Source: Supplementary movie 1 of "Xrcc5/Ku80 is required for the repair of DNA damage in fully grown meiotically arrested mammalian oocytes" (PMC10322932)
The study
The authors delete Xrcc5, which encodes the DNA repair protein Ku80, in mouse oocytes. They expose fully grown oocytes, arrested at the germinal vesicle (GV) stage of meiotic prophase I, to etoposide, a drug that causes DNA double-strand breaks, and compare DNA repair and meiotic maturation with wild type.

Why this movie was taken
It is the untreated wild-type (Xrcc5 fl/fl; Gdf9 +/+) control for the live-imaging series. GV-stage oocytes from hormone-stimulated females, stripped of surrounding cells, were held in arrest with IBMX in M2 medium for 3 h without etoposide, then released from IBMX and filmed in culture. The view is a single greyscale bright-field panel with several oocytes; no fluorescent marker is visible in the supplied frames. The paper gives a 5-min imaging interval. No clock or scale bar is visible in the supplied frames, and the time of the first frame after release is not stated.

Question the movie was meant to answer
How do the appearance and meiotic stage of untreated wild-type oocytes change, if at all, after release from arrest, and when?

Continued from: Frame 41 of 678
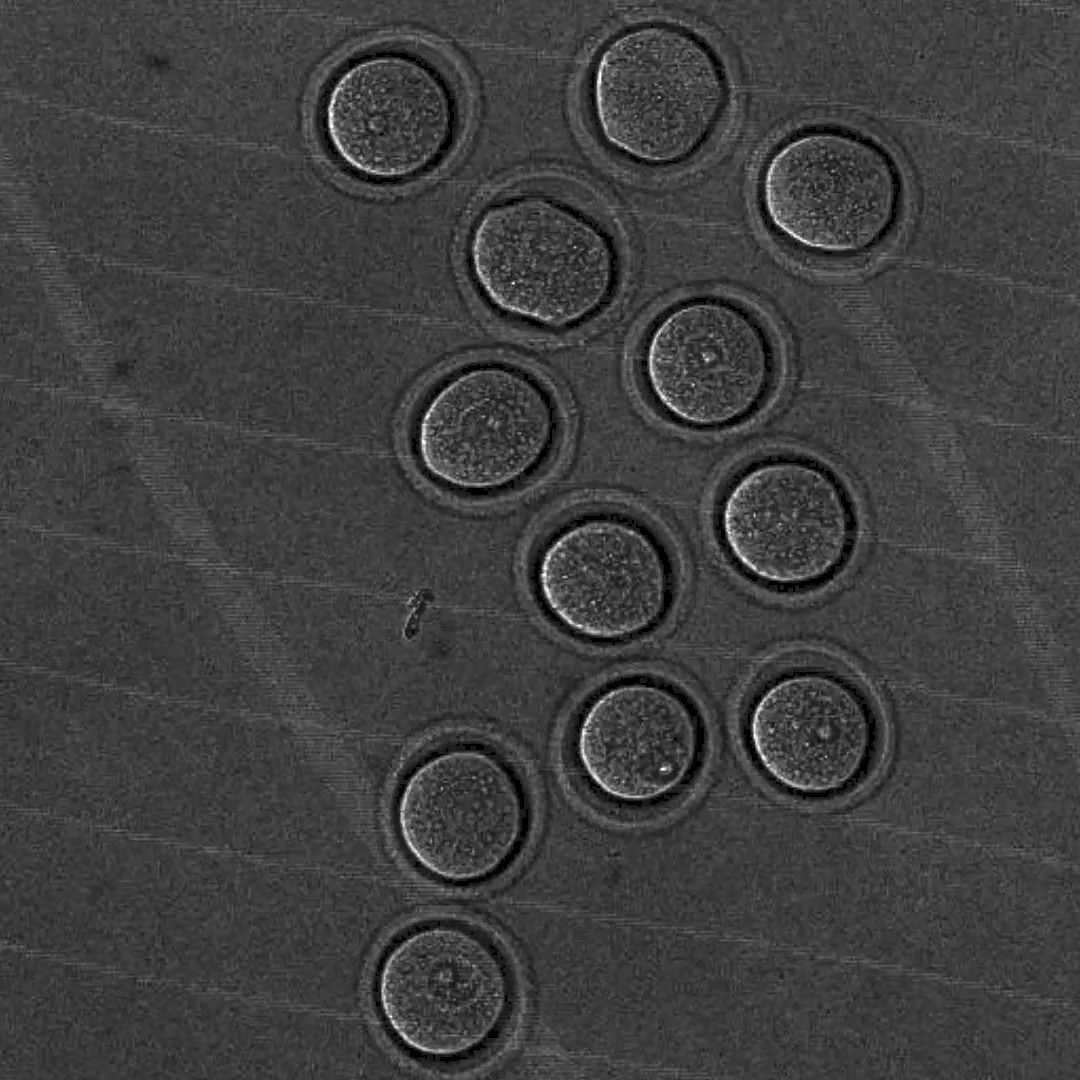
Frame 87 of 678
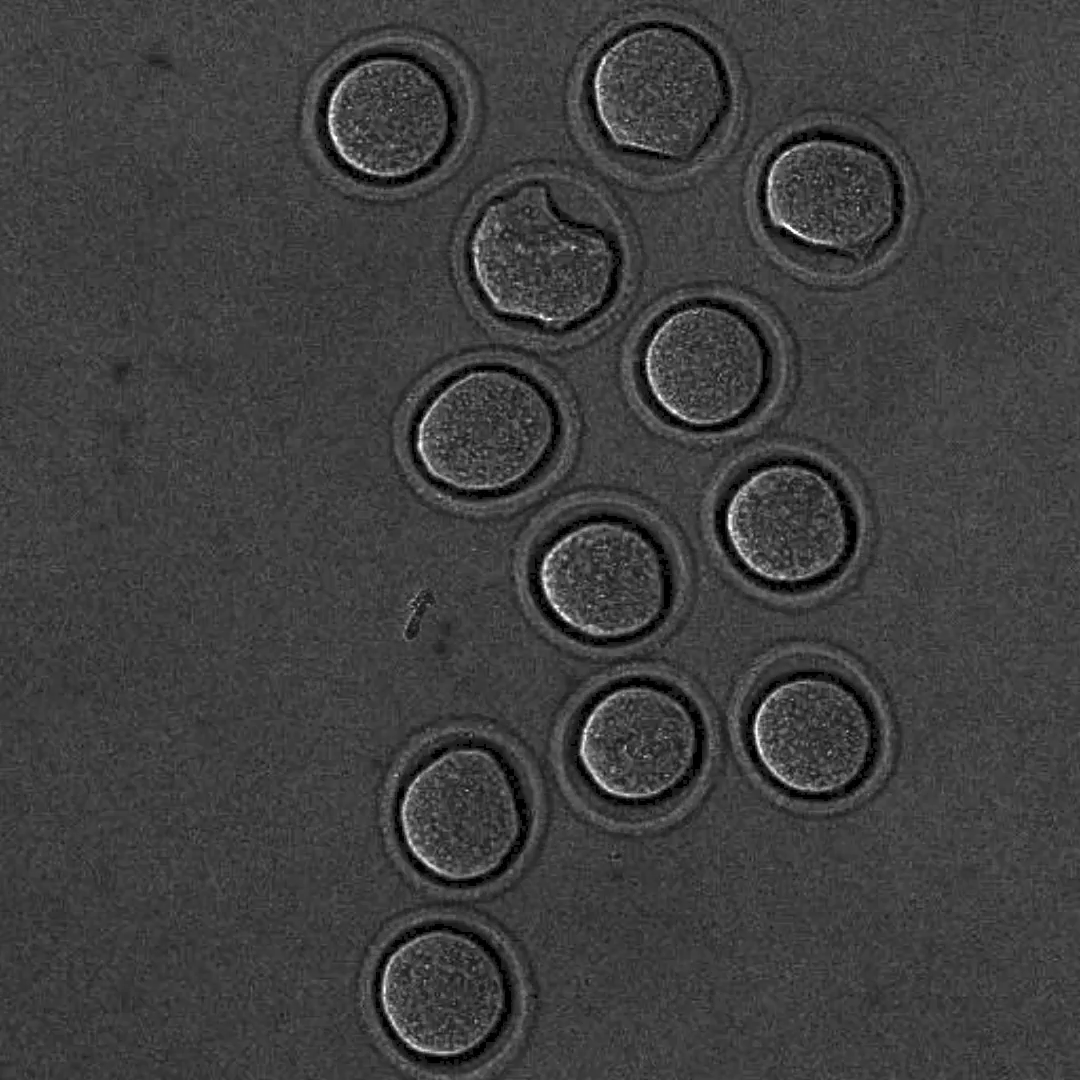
All twelve oocytes have now probably resumed meiosis. The left-hand and lowermost oocytes lose their nucleoli first in this interval, then the lower right cell, and finally the upper left, central upper and lower central cells. The last are gone about 65 minutes into filming, and none returns while the cell outlines stay sharp. Sustained loss across the group makes a focal change unlikely and fits completed GVBD, with CDK1-cyclin B activity high. The whole group therefore loses its nucleoli within about half an hour.

After the nucleoli are gone, the cell surface becomes the active site. The most angular oocyte pulls inward from its zona, forming deep scallops between projecting points; the upper right cell follows with a scalloped lower edge, and the uppermost and lower left cells flatten. The points may be remaining attachments to the zona while the intervening membrane retracts. In other work, cortical actin remodelling lowers tension during meiosis I, which could make the surface easier to deform. General osmotic shrinkage looks less likely here, because the projected area of the round cells has barely changed. Spindle assembly may be beginning but is invisible here, and no polar body has formed.

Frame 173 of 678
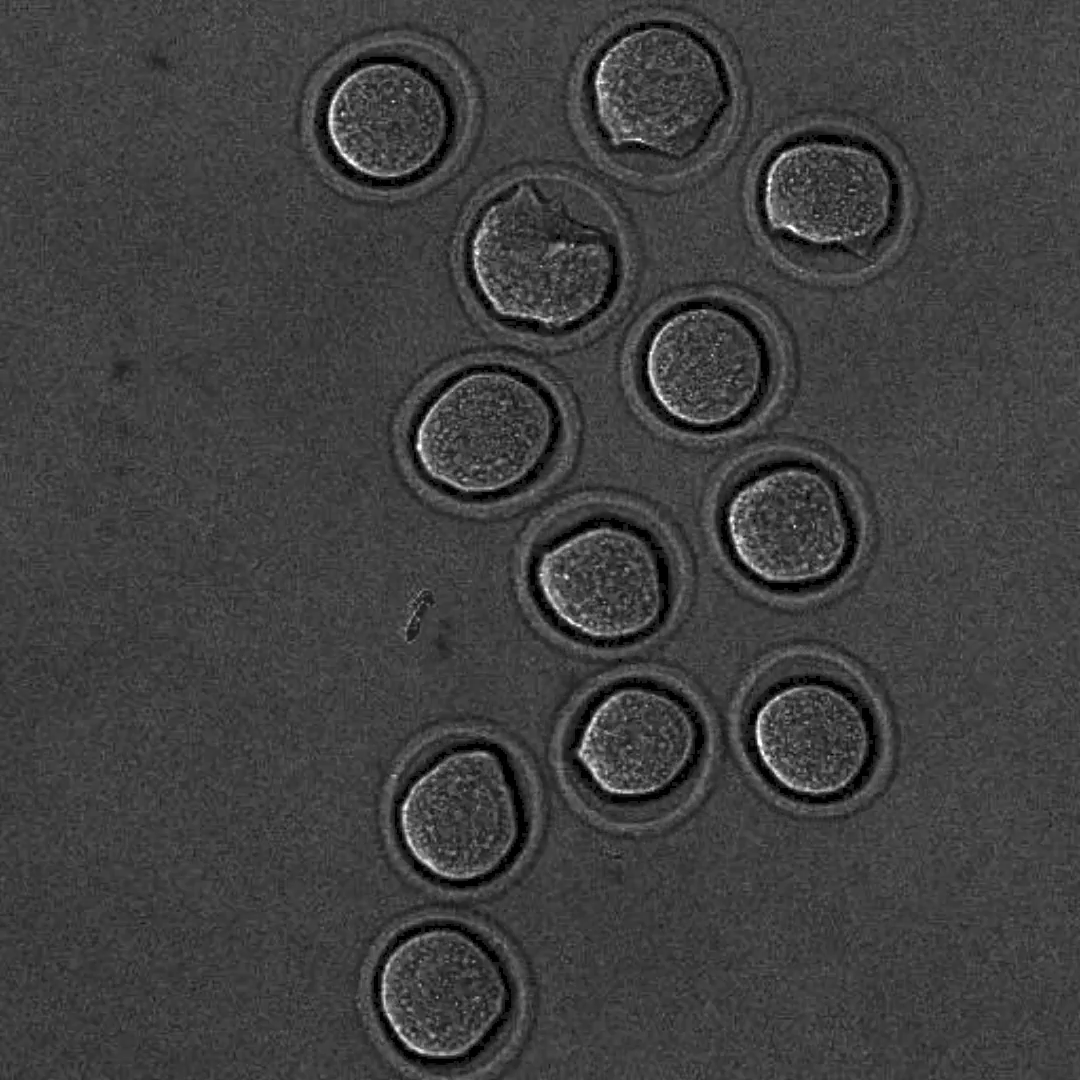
The oocytes are probably still loosening from their zonae in meiosis I: no nucleolus has returned, supporting completed GVBD, and no polar body has formed. Shape change spreads to cells that were nearly round. The lower central and central oocytes each develop a corner early in the interval and largely keep it, while the right-hand oocyte becomes more faceted. In the uppermost and most angular cells the granular cytoplasm withdraws, leaving thin, pale sheets of membrane stretched between the points, and the upper right cell's corner narrows to a thin point reaching toward its zona. Most of the rounder cells are also getting smaller, by about 5–9% in projected area since filming began.

Tapered points beside retracting membrane favour lingering attachments over general cortical contraction. In other work, the arrested mouse oocyte is tightly attached to its zona and is freed shortly after ovulation is triggered, when the glycine transporter GLYT1 also becomes active. In isolated oocytes, however, GLYT1 switches on within 1–2 hours even while meiotic arrest is held (PMC5429605), so it was probably active before filming and cannot alone explain the timing here. Falling cortical tension after GVBD may help. The oocytes that stay round may have detached more evenly. Spindle assembly is probably proceeding unseen.

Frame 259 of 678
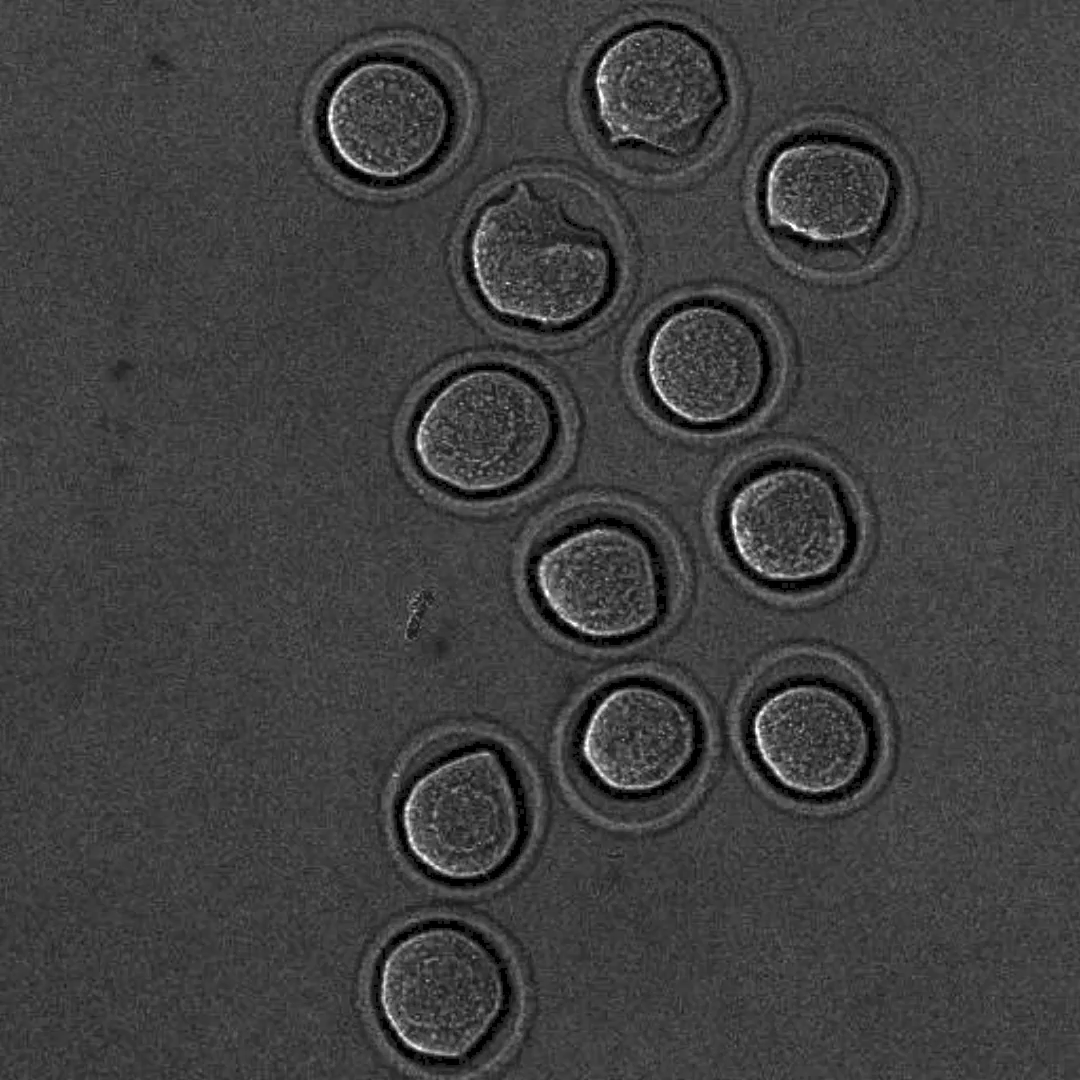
The oocytes are probably building and enclosing their meiosis I spindles, with organelles reorganising around them. From about the middle of the interval, a faint ring of granular cytoplasm appears in the lower left oocyte, and similar arcs emerge in the left-hand, uppermost and some central cells. No nucleolus lies inside them, so re-formed GVs are unlikely. In other work, mitochondria and endoplasmic reticulum gather around the forming mouse spindle, which could produce such a boundary. Neither spindle nor organelles are labelled here, and a focal change could also reveal or exaggerate the rings.

Meanwhile, surface remodelling slows and becomes mixed. The lowermost oocyte gains a corner, and the lower left cell's corner sharpens. The lower central oocyte's corner fluctuates and then blunts, as if an attachment to the zona were releasing, while the deepest scallops persist. No polar body has formed, so anaphase I has not visibly been completed in any cell.

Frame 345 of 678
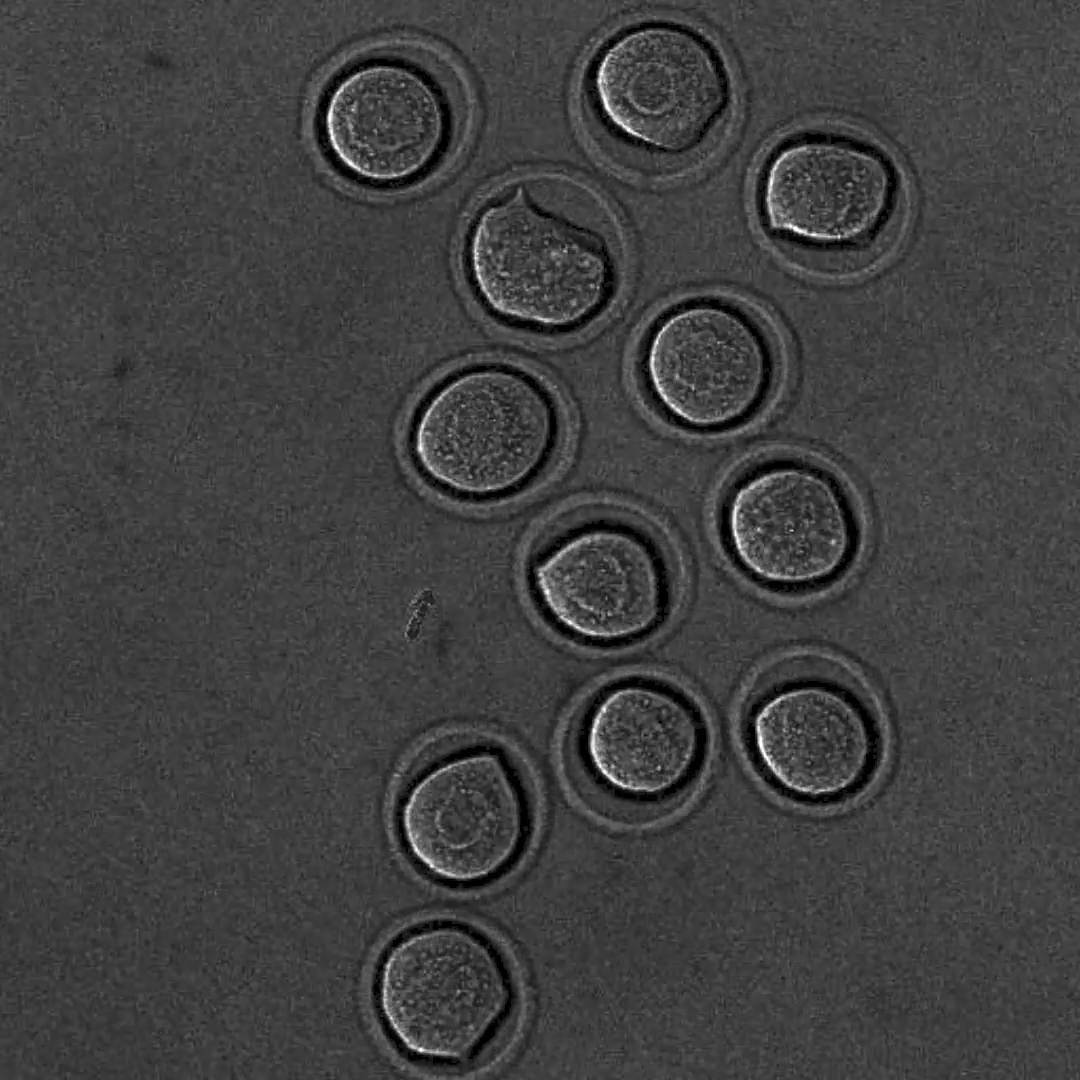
The oocytes are probably well into meiosis I spindle assembly, each organising a zone of cytoplasm around its chromosomes. The rings I noted before persist and sharpen in the uppermost, central and lower left oocytes, and one emerges in the upper left cell late on. Their persistence and spread make a passing focal change less likely. They still lack a nucleolus, so mitochondria and endoplasmic reticulum gathered around a spindle remain the best guess, though neither is labelled.

At the surface, the most deformed cells begin to recover. The uppermost oocyte keeps its scallops for most of the interval, then smooths quickly; the upper right cell's thin point withdraws, and the most angular cell's notch becomes shallower while one peak remains. The lower central cell is now nearly round. Last attachments to the zona are probably releasing, letting cortical tension smooth the membrane. Detachment is not synchronous: the central oocyte's corner sharpens, and the lowermost cell's edge pulls inward beside its corner. No polar body has formed.

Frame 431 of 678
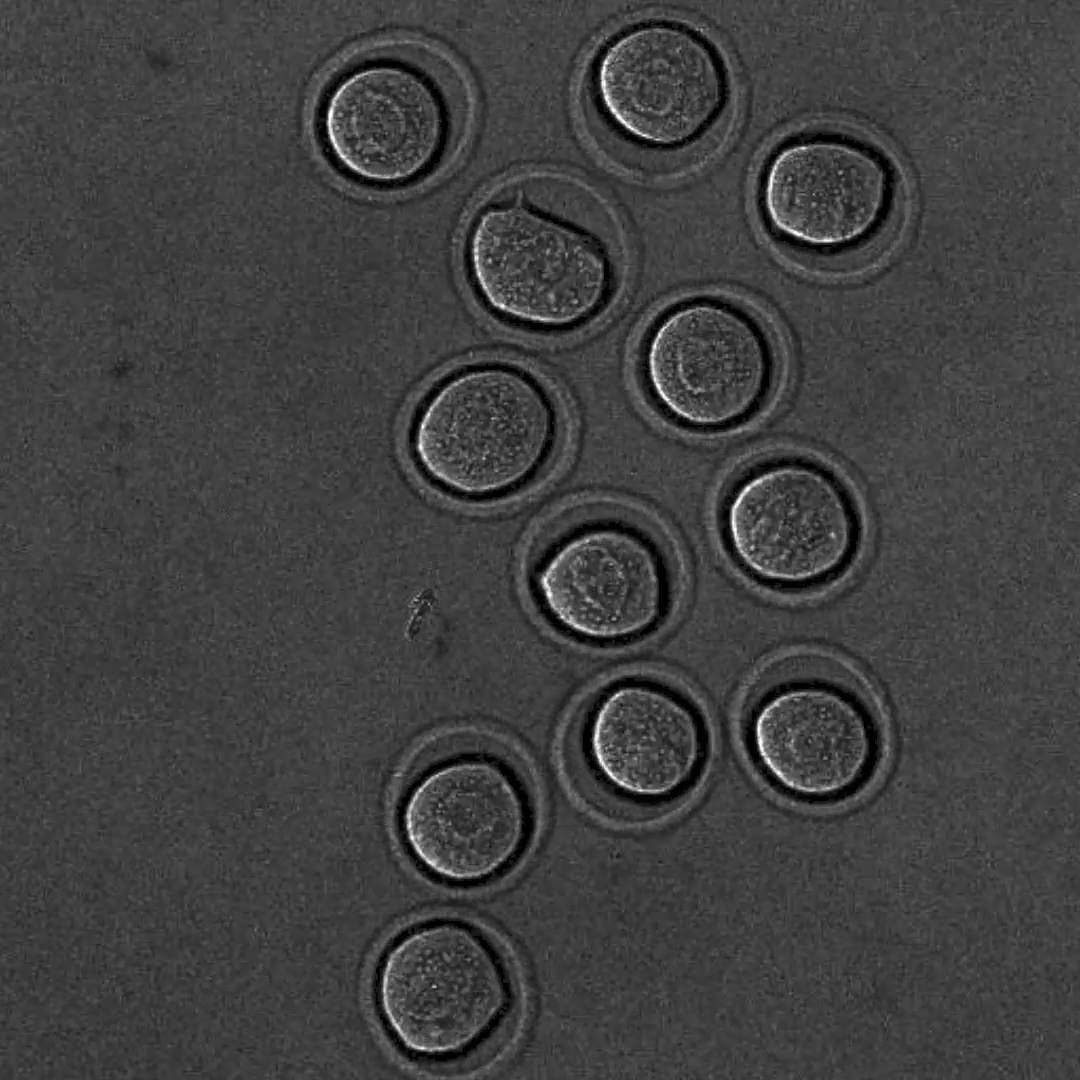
The oocytes are mostly rounding up while still in meiosis I, probably because their last attachments to the zona are giving way and cortical tension is smoothing the freed membrane. The lower left cell loses its corner by mid-interval, followed by gradual smoothing of the uppermost and upper right cells. The most angular oocyte's peak shrinks to a thin strand toward the zona as its notch flattens, as expected of a membrane tether left behind by retracting cortex. The lowermost cell's lower corner also blunts. Release remains uneven, since the central oocyte keeps its corner.

Inside, the zones of organised cytoplasm persist in several cells, and one appears late in the oocyte above and to the right of the centre. The central oocyte's ring becomes more elongated, which could reflect organelles following a lengthening bipolar spindle, but a turn of the zone or a focal change would look similar. No zone has clearly reached the cortex and no polar body has formed, so anaphase I probably still lies ahead.

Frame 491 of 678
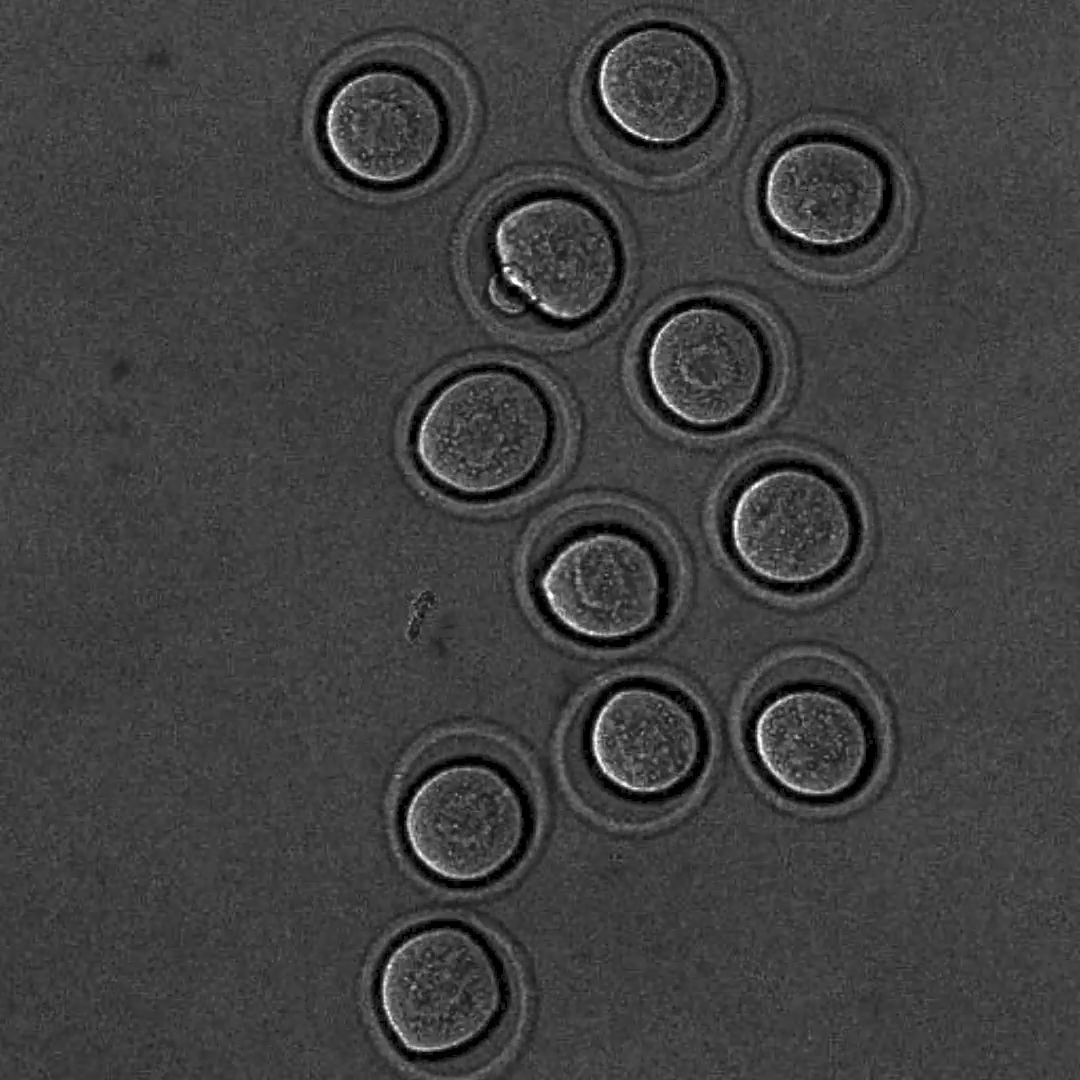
The first oocyte is probably completing anaphase I and extruding its first polar body. It is the formerly most angular cell, one of the first three to lose its nucleolus. Its strand toward the zona disappears, but a flattened edge remains until a single time point in which the cell largely rounds up and a small bright patch appears at the cortex away from the old tether. Over the next few time points a clear bud protrudes there into the perivitelline space. The bud's position argues against a remnant attachment, though a cortical bleb remains possible unless it persists. The abrupt rounding in the same step suggests that the whole cortex changes tension as division begins.

In other work, spindle checkpoint satisfaction lets APC/C-Cdc20 destroy securin and cyclin B; separase then releases homologous chromosomes, while actin positions the spindle at the cortex for asymmetric division. Counting changes of image at 5 minutes each, the patch appears about 9.3 hours into filming and 8.7 hours after this cell lost its nucleolus, normal for mouse.

The other eleven show no polar body. Several keep their inner zones, that of the upper central cell becoming more compact, and the central oocyte keeps its corner.

